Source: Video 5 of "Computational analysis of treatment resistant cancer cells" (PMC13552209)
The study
The author films fluorescently tagged microtubule-associated proteins in cultured cancer and epithelial cells, detects and tracks the fluorescent features by software, and compares microtubule dynamics between cell types and drug treatments.

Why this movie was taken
It appears in a section on microtubules in metastatic and migrating cells, as an example of CLIP-170, a microtubule-associated protein. The grey image is presumably fluorescent CLIP-170. The green dots are not explained; they are probably positions marked by the detection software in each frame, not a second fluorescent label. Single panel. The cell line, tag, treatment, scale and frame interval are not given for this movie. About 125 distinct images; the paper's other movies of this length were taken every 0.5 s, but this is not stated here. No clock or scale bar is printed.

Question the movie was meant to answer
Where is the CLIP-170 signal in the cell, what form does it take, and how does it change over time?

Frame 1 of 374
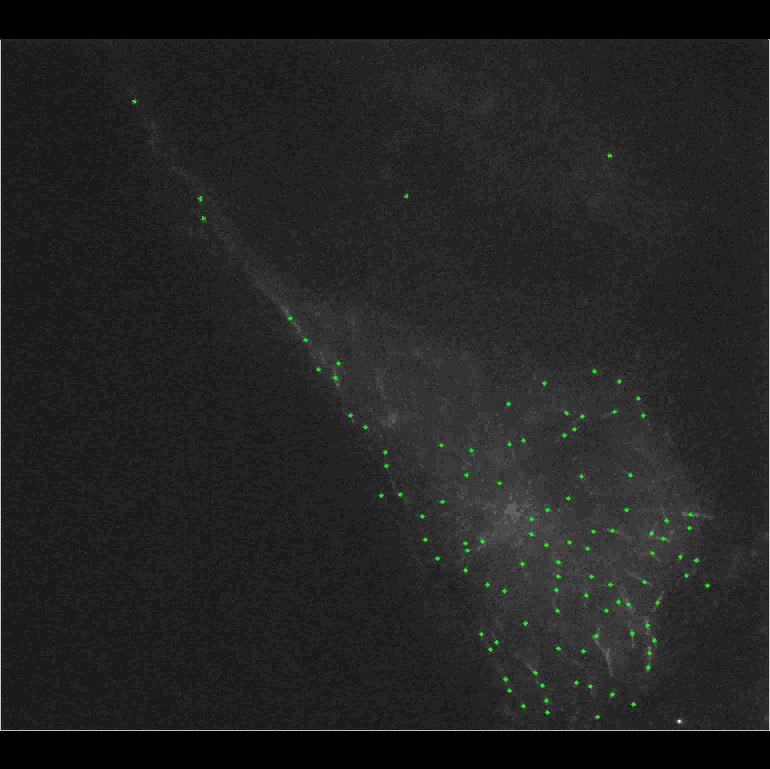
The cell is strongly polarized, with a broad body and one long, thin process, a shape typical of a migrating cell, although one frame cannot show whether it is moving. Its microtubules are the system being probed. In animal cells these tubulin polymers usually grow outward from the centrosome, and CLIP-170 joins their growing plus ends, recruited by EB proteins and the tyrosinated tail of fresh tubulin. It binds and releases within seconds, so a growing end carries a short comet that disappears when growth stops. Tracking comets therefore reports where and how fast microtubules grow, but says little about shrinkage.

Here CLIP-170 forms faint short streaks over a diffuse, probably cytosolic, pool. A brighter hub in the cell body is probably the centrosomal region, where many microtubules would begin. The clearest streaks lie toward the broad margin opposite the process, many roughly in line with the hub, as expected of ends growing outward; others line the base of the process. Some are long for comets, so CLIP-170 may also coat stretches of lattice; high expression is known to cause patches and microtubule bundles (PMC8664194). The dots, presumably software detections, cluster in the same regions, but a few fall on faint spots outside the cell, in what looks like a much dimmer neighbour. Growth direction needs later frames.

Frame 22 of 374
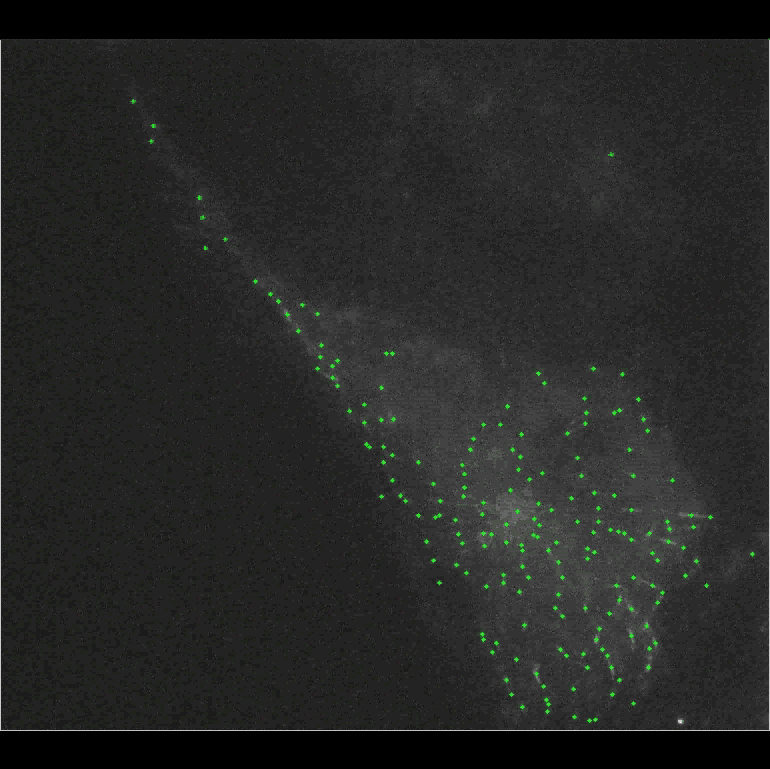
CLIP-170 stays concentrated on much the same microtubule segments over this short interval, probably about 3 s if the paper's usual frame rate applies. A streak at the broad margin keeps nearly the same position and length, as expected of an end that has already reached the cortex, and several near the cell's lower end persist with small changes in brightness. A fainter streak just inward of the margin shifts outward by about a third of its own length, so at least one end probably grows, slowly. Growth this slow is hard to tell from standing still over so few images. One long streak in the lower cell body loses its outer part early, so some binding is transient; CLIP-170 may have left an end that stopped growing, or the microtubule may have moved out of focus.

The hub stays bright, consistent with a centrosomal region, but no streak can be followed outward from it yet. The detections increase, especially around the hub, then partly drop again; without matching new streaks, this probably reflects detection of weak signal rather than a burst of nucleation. The cell outline does not advance.

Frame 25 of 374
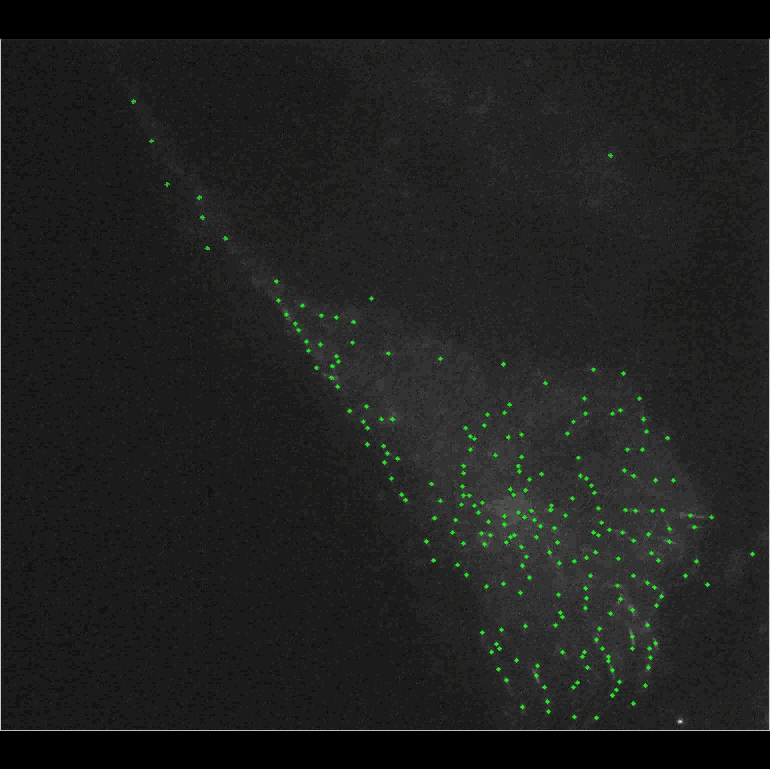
CLIP-170 remains on the same microtubule segments, with no clear growth or loss. This is probably a single acquisition step, about 0.5 s if the paper's usual rate applies. Microtubule ends in other cultured cells typically grow a few tenths of a micrometre per second (PMC8606533), so even a growing end would move only 0.1–0.2 µm here. The steady streaks at the broad margin and in the lower cell body therefore cannot separate growing ends from paused ones or from CLIP-170 held on the lattice. The cell and the area outside it dim together by about a fifth, which is an illumination or scaling change and not release of CLIP-170.

Detections nevertheless increase again around the hub and in the cell body without matching new streaks, too abruptly for that many new ends to have formed, so unstable detection of weak signal is the likelier cause. Several now fall in a row between the hub and the persistent margin streak. They may mark weak CLIP-170 along one radial microtubule, but a single row could also be chance.

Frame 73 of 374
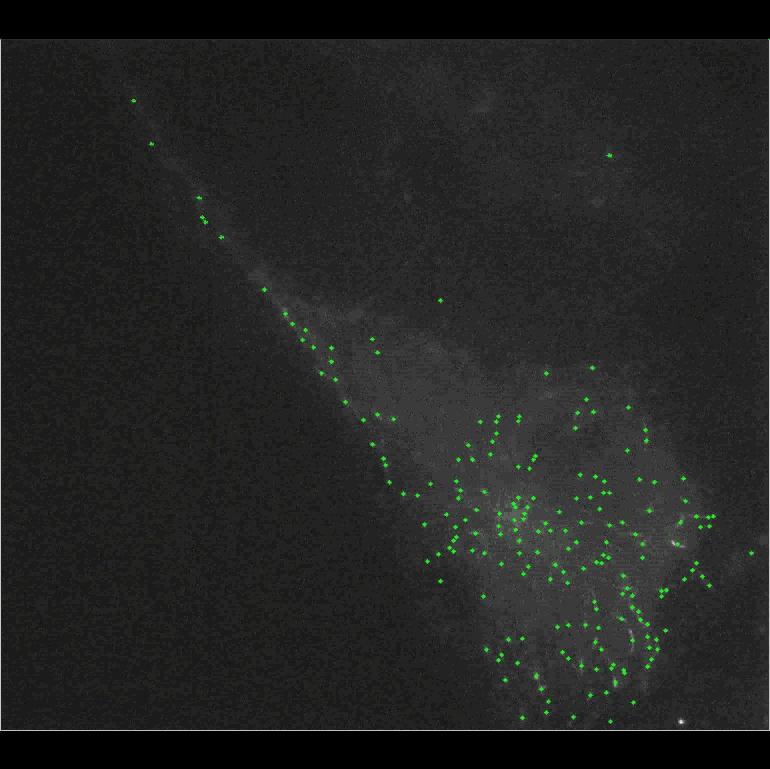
CLIP-170 advances toward the broad margin on a short streak and then brightens there, the clearest change so far. The streak moves outward by a little under half its length, with its rear following its tip, as a comet on a growing plus end would. It becomes bright and hooked where a second, upright strand meets it just inside the margin. The end may bend as it pushes against the cell cortex, as seen in other cells, but two crossing microtubules would look much the same. Another streak, behind the older margin streak and in line with the hub, also creeps outward. The margin streak itself keeps its place and weakens, so CLIP-170 there was not permanently bound, unless the microtubule shifted out of focus.

In the lower cell body, long or bent streaks brighten and fade, and two shift slowly toward the cell's lower end. Over the whole cell, streaks that change position move mostly away from the hub, so the hub is probably where these microtubules begin. Detections near the hub drop and return without matching streaks. The cell edge does not advance over what is probably about 8 s.

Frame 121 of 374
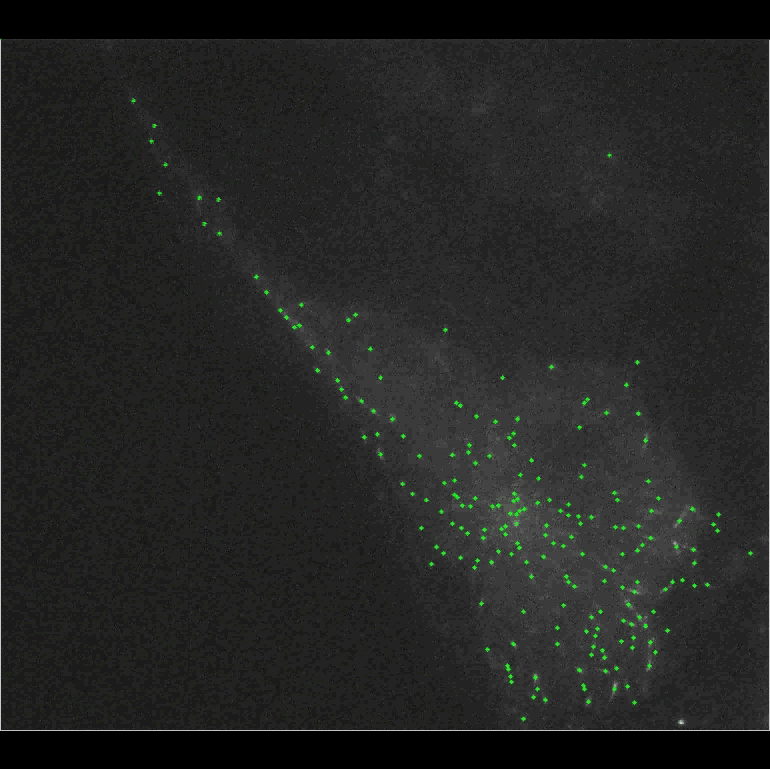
A microtubule end now grows obliquely to the broad margin. A new slanting streak appears just inside it and lengthens, its tip reaching the edge while its rear stays put. Because it lies at an angle to the earlier margin streak, it is probably a different microtubule. The anchored rear suggests that CLIP-170 lingers on the lattice behind the tip. The short bright piece nearby dims, as it would if that end stopped growing.

In the lower cell body, the upright streak fades and angled, partly crossing segments close to it brighten, then weaken. No single streak can be followed from one position to the other, so this looks like shifting occupancy on several overlapping microtubules. A separate streak nearer the lower end keeps advancing slowly, still away from the hub.

Between hub and margin, more streaks creep outward, at a pace that moves a streak by its own length only over tens of images. This fits slow plus-end growth. The hub remains the brightest broad region, and its detections fall and rise without matching streaks. The cell edge does not clearly advance over what is probably about 8 s.

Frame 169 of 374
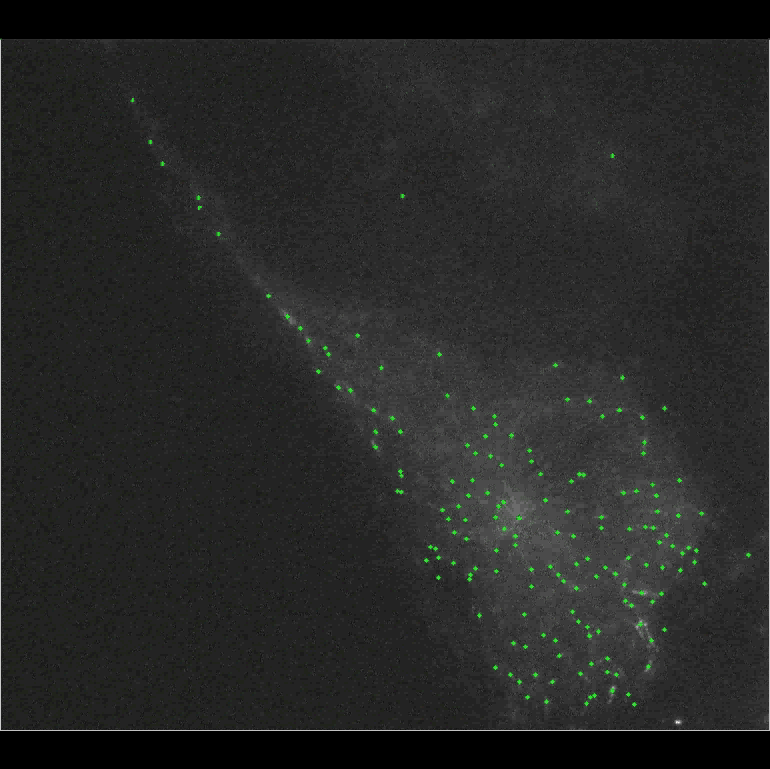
A microtubule end that reached the broad margin turns and follows the edge. Its CLIP-170 streak hooks at the outer tip, and the hooked part extends along the margin while the older, straight part fades. By the end only a faint arch remains. An end that met the cortex, bent, grew along it for a while and then stopped would lose its CLIP-170 this way, though drift out of focus is not excluded.

In the lower body, the angled segments give way to a curved line near the edge. CLIP-170 then brightens sharply where this line kinks and a second strand meets it, leaving a forked pattern that persists but dims slightly. Microtubules buckling or crossing there seem likely. In other cells CLIP-170 can mark lattice sites where rescue occurs, so local binding at a strained or repaired lattice is possible, but overlapping strands alone would also look brighter.

Streaks between hub and margin continue to creep outward. The hub stays distinct even when its detections almost vanish, so dot number is not a measure of CLIP-170 there.

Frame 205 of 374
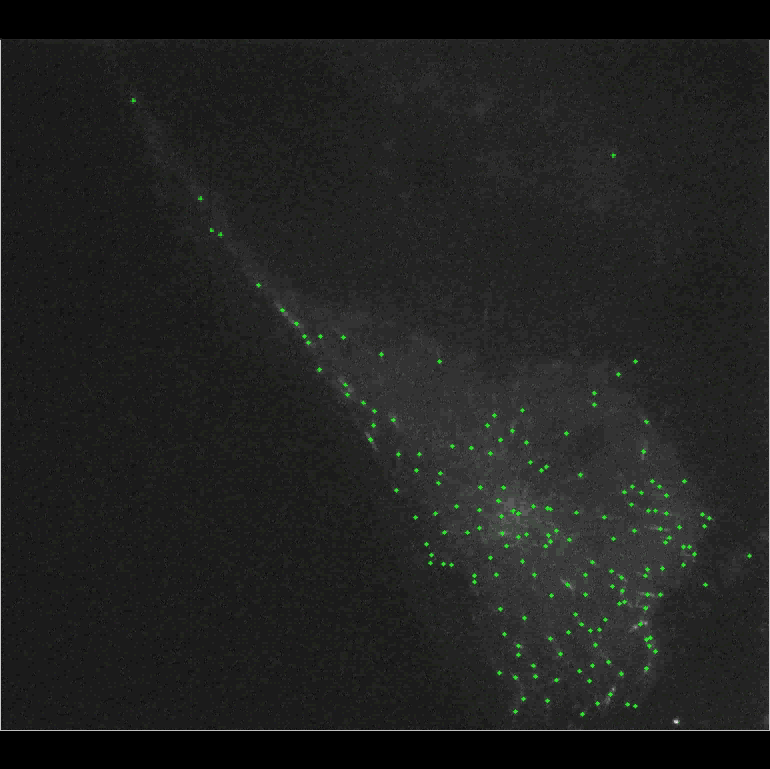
CLIP-170 moves off the forked focus near the lower edge while a new binding site appears deeper in the cell. The fork is bright at first. Over what is probably about 6 s its strands fade, the brightest part of one shifts down along the concave edge, and a short oblique piece at the kink lengthens a little into the cell. The first looks like an end following the edge, the second like an end turned back from it, though overlapping strands make both readings uncertain.

Meanwhile a short streak emerges between the hub and the lower edge, roughly in line with the hub, and sharpens without clearly travelling. Its alignment fits a microtubule radiating from the hub, but its near-stationary position favours a paused or slow end, or CLIP-170 binding the lattice, over a fast comet.

Other ends do advance. Short streaks aimed at the broad margin creep outward, another higher up slides along the edge, and a streak at the base of the process moves toward the process. Peripheral microtubules therefore both approach the cortex and follow it, and some grow into the process. The cell edge does not clearly advance.

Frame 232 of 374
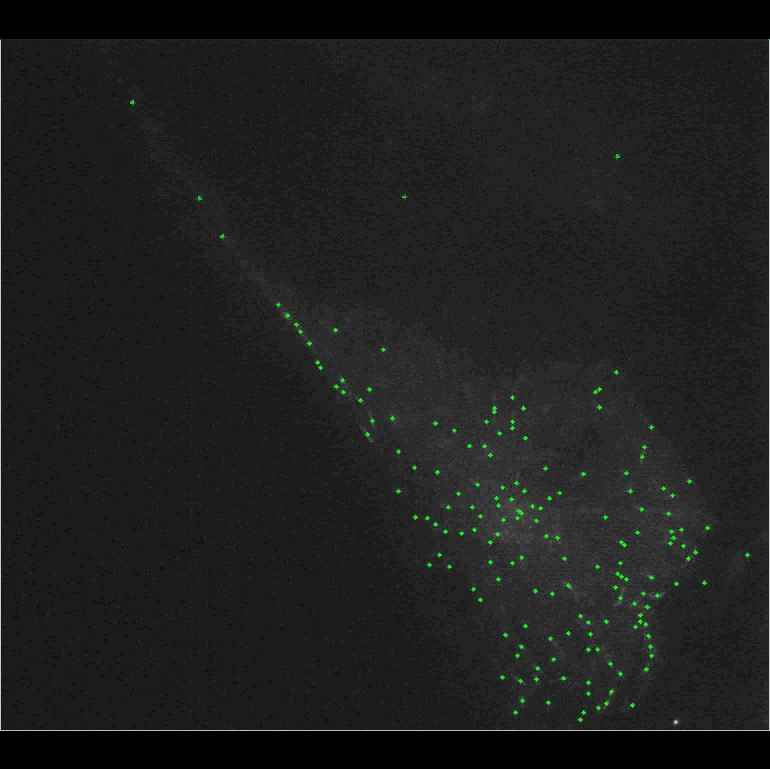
CLIP-170 leaves several short segments stacked just inside the concave lower edge but stays on the curved path along that edge. The stacked streaks and spots are brightest early, then weaken over what is probably 4–5 s, leaving faint oblique pieces. None can be followed inward or outward, so this looks like local loss of binding. Ends that stopped growing at the cortex would lose CLIP-170 this way, but the diffuse pool and hub also look dimmer by the end, so a focus or illumination change may account for part of it. Along the curved path, the brightest stretch has shifted slightly farther down the edge, as a slowly growing end would.

The short streak between hub and lower edge stays nearly in place, though fainter. Comets in other cells usually move a micrometre or more in such a time, so a paused end or lattice-bound CLIP-170 is now the better reading for this streak. It is not typical: the streak at the base of the process continues toward the process, the one alongside the upper margin creeps along the edge, and several others move away from the hub. The cell edge does not advance.

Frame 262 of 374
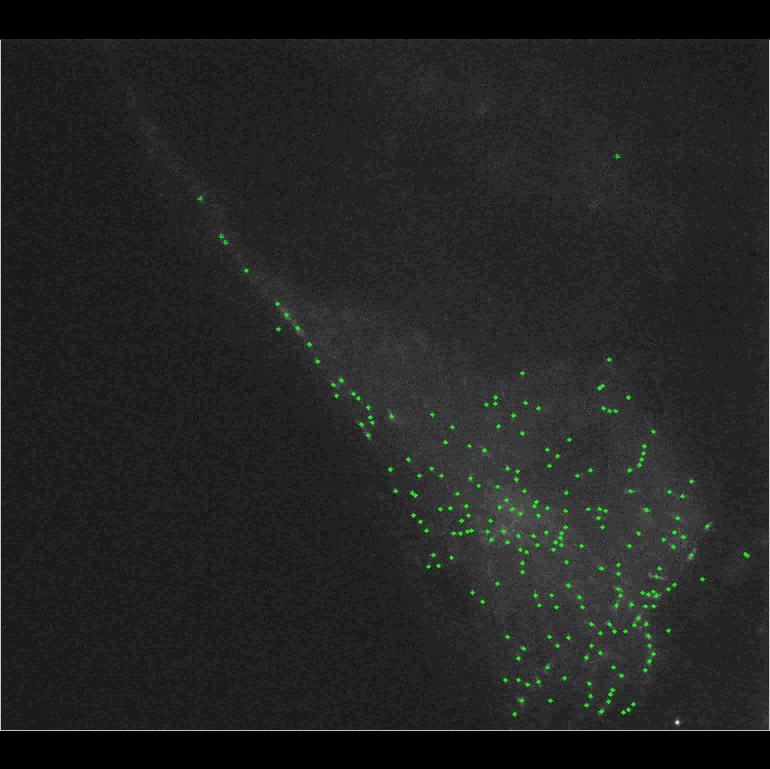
CLIP-170 becomes clear on a short, hooked microtubule segment just inside the concave lower edge, where only a faint streak showed before. It stays nearly in place for part of what is probably about 5 s, then weakens. A microtubule bent near the cortex, with CLIP-170 briefly enriched along it, fits better than a travelling comet, though a strand tilting into focus would look similar.

CLIP-170 meanwhile fades from the short streak between hub and lower edge, so that paused end or lattice site was also temporary, unless it left focus. Near the broad margin, short streaks aimed at the edge creep toward it, as expected of growing microtubule ends, although none has been followed all the way from the hub. The streak at the base of the process advances farther toward the process, and the one beside the upper margin continues along the edge.

The diffuse pool and hub are not dimmer than before, which weakens bleaching as the explanation for the earlier losses. The hooked segment is clearest while largely undotted, so detections can miss real CLIP-170 structures. The cell edge does not clearly advance.

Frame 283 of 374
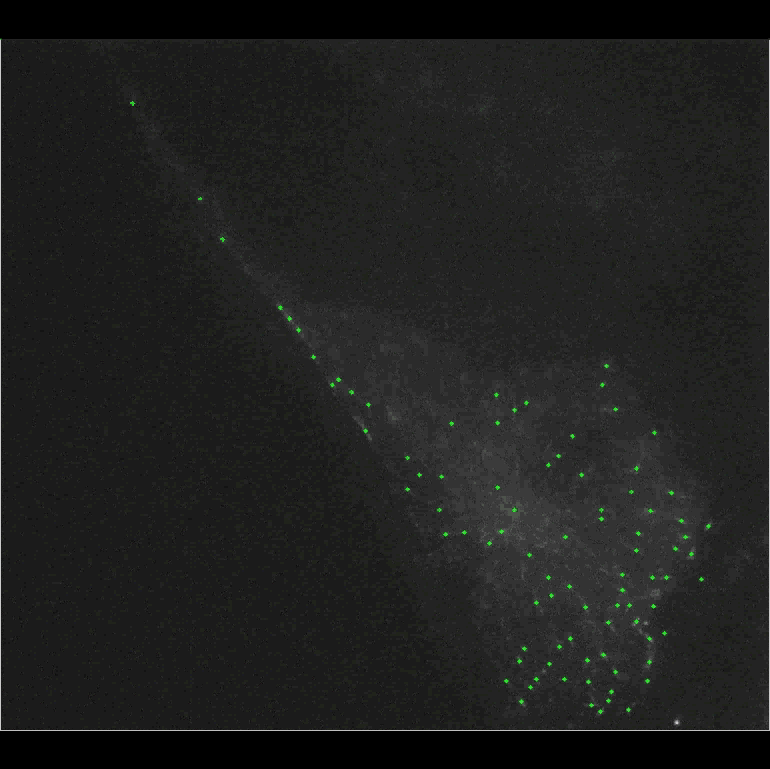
CLIP-170 stays bound along a curved microtubule path just inside the concave lower edge, over what is probably 3–4 s. The long arc keeps its place while its upper part sharpens into a small kink or fork. With no clear tip advancing along it now, this fits CLIP-170 occupying a bent lattice, or several overlapping microtubules held near the cortex, better than one growing plus end. The kink lies near the site that forked earlier, so microtubules may repeatedly bend or cross there, though the same strand cannot be identified with certainty.

At the base of the process, a streak parallel to the cell edge creeps slightly farther toward the process, so at least one microtubule is probably still growing into it. Strands at the narrow neck just ahead stay labelled and in place, as expected of aligned, longer-lived microtubules.

Detections fall to well under half, especially around the hub, yet the hub and arc remain visible. This again argues against an equivalent loss of microtubule ends. The cell edge does not clearly advance.

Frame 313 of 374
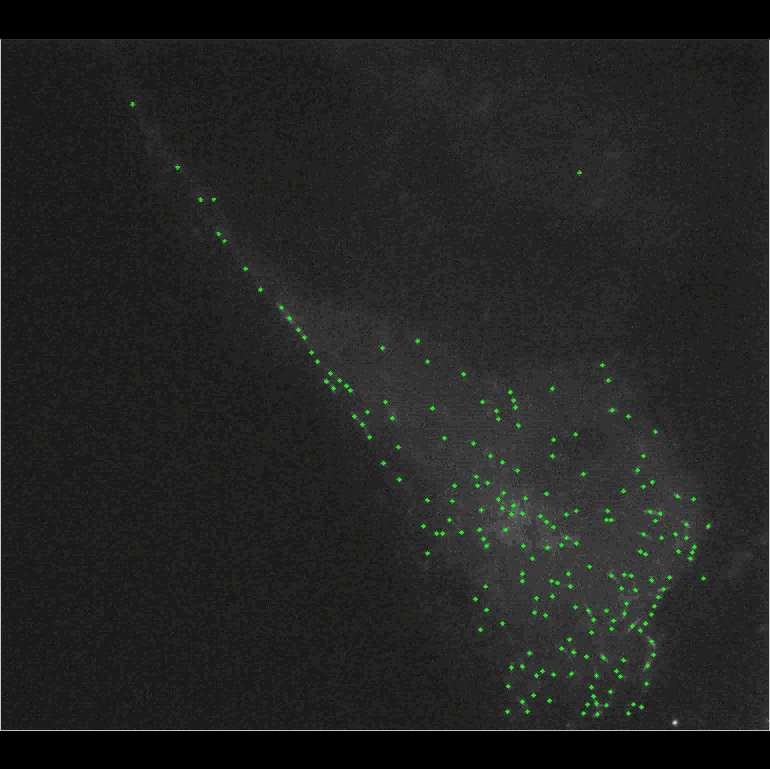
CLIP-170 stays on the curved path inside the concave lower edge, so some microtubule there probably keeps its bent shape for the whole interval, probably about 5 s. A growing comet would have shifted along it by now, so lattice binding on one or more microtubules held against the cortex remains the better reading. At its upper end, however, one oblique strand of the fork lengthens away from the edge into the cell body, with its tip advancing while its rear moves little. An end that turned back at the concavity and kept growing would look like this.

Elsewhere, a thin oblique streak just inward of the arc fades by mid-interval. A short streak pointing toward the broad margin brightens and its outer end moves outward, consistent with slow growth along a microtubule that keeps some CLIP-170 behind its tip. The streak at the base of the process dims but continues toward the process.

Detections around the hub rise, drop and rise again within a few images, with no streak leaving it, so they do not show renewed nucleation. The cell edge does not clearly advance.

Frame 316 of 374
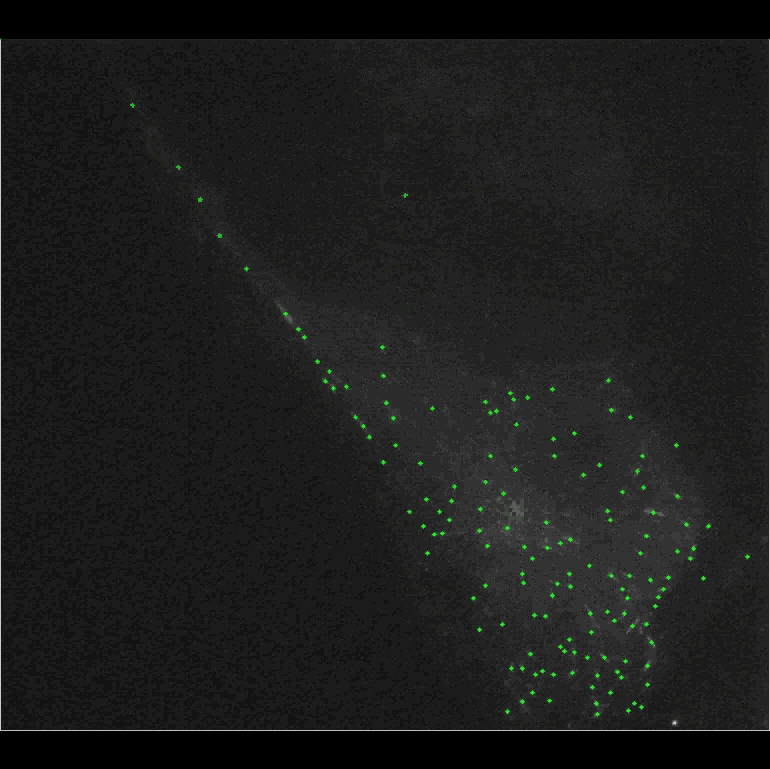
CLIP-170 stays on the same microtubule segments, with no resolvable growth or loss, as expected over what is probably a single 0.5 s step. The curved path inside the concave lower edge and the oblique strands at its upper end keep their positions, as does the short streak pointing toward the broad margin. That streak looks clearer partly because fewer dots cover it, so new binding need not be involved. The cell and the area outside it dim together in this image, which is not a loss of CLIP-170.

At the base of the process, the short streak is distinct, parallel to the cell edge and pointing into the process. Its slow advance is far too small to see in one step.

Detections drop around the hub while its CLIP-170 signal remains. Microtubule ends would be unlikely to vanish in such numbers in one step, so a change in what the software detects is again more likely.

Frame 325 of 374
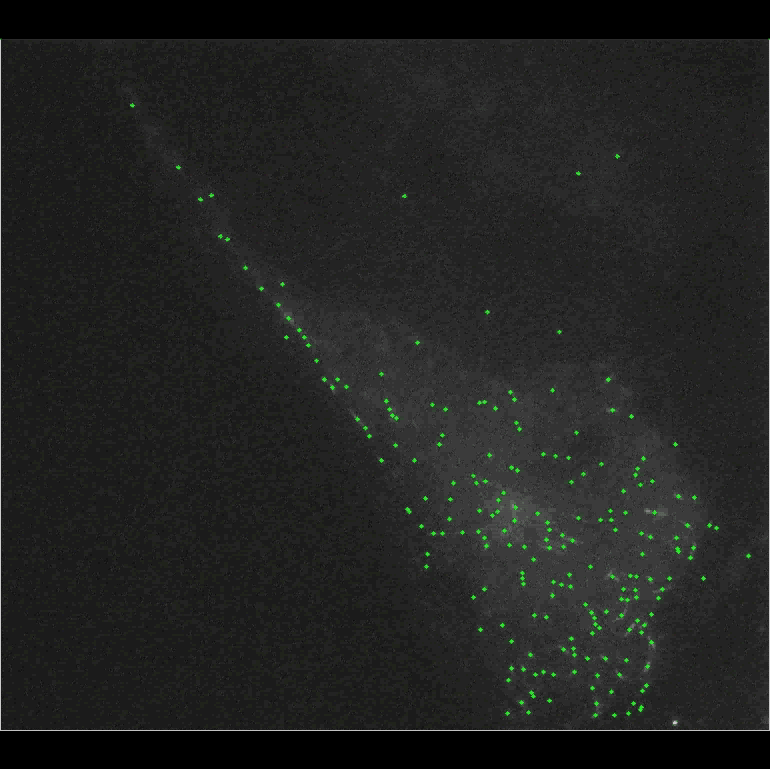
CLIP-170 becomes clearer on bent microtubule segments just inward of the curved path along the concave lower edge. A faint patch there sharpens into a hooked strand within what is probably 1–1.5 s, then partly dims or is hidden by dots, while the curved path itself holds its place. A whole segment appearing together, with no tip advancing along it, fits CLIP-170 binding an existing bent or crossing lattice better than a growing plus end, though a strand tilting into focus would look the same. The site is close to the earlier forks, so microtubules probably remain crowded or bent there.

The streak pointing toward the broad margin shows no clear shift, but at the pace seen so far it would move only a small part of its length in three images, so slow growth is not excluded. The one at the base of the process also persists.

Detections drop, then rise well above their starting number, including a few outside the cell on the same faint spots marked before. Those cannot be this cell's microtubule ends, so dot number again does not report a burst of growth.

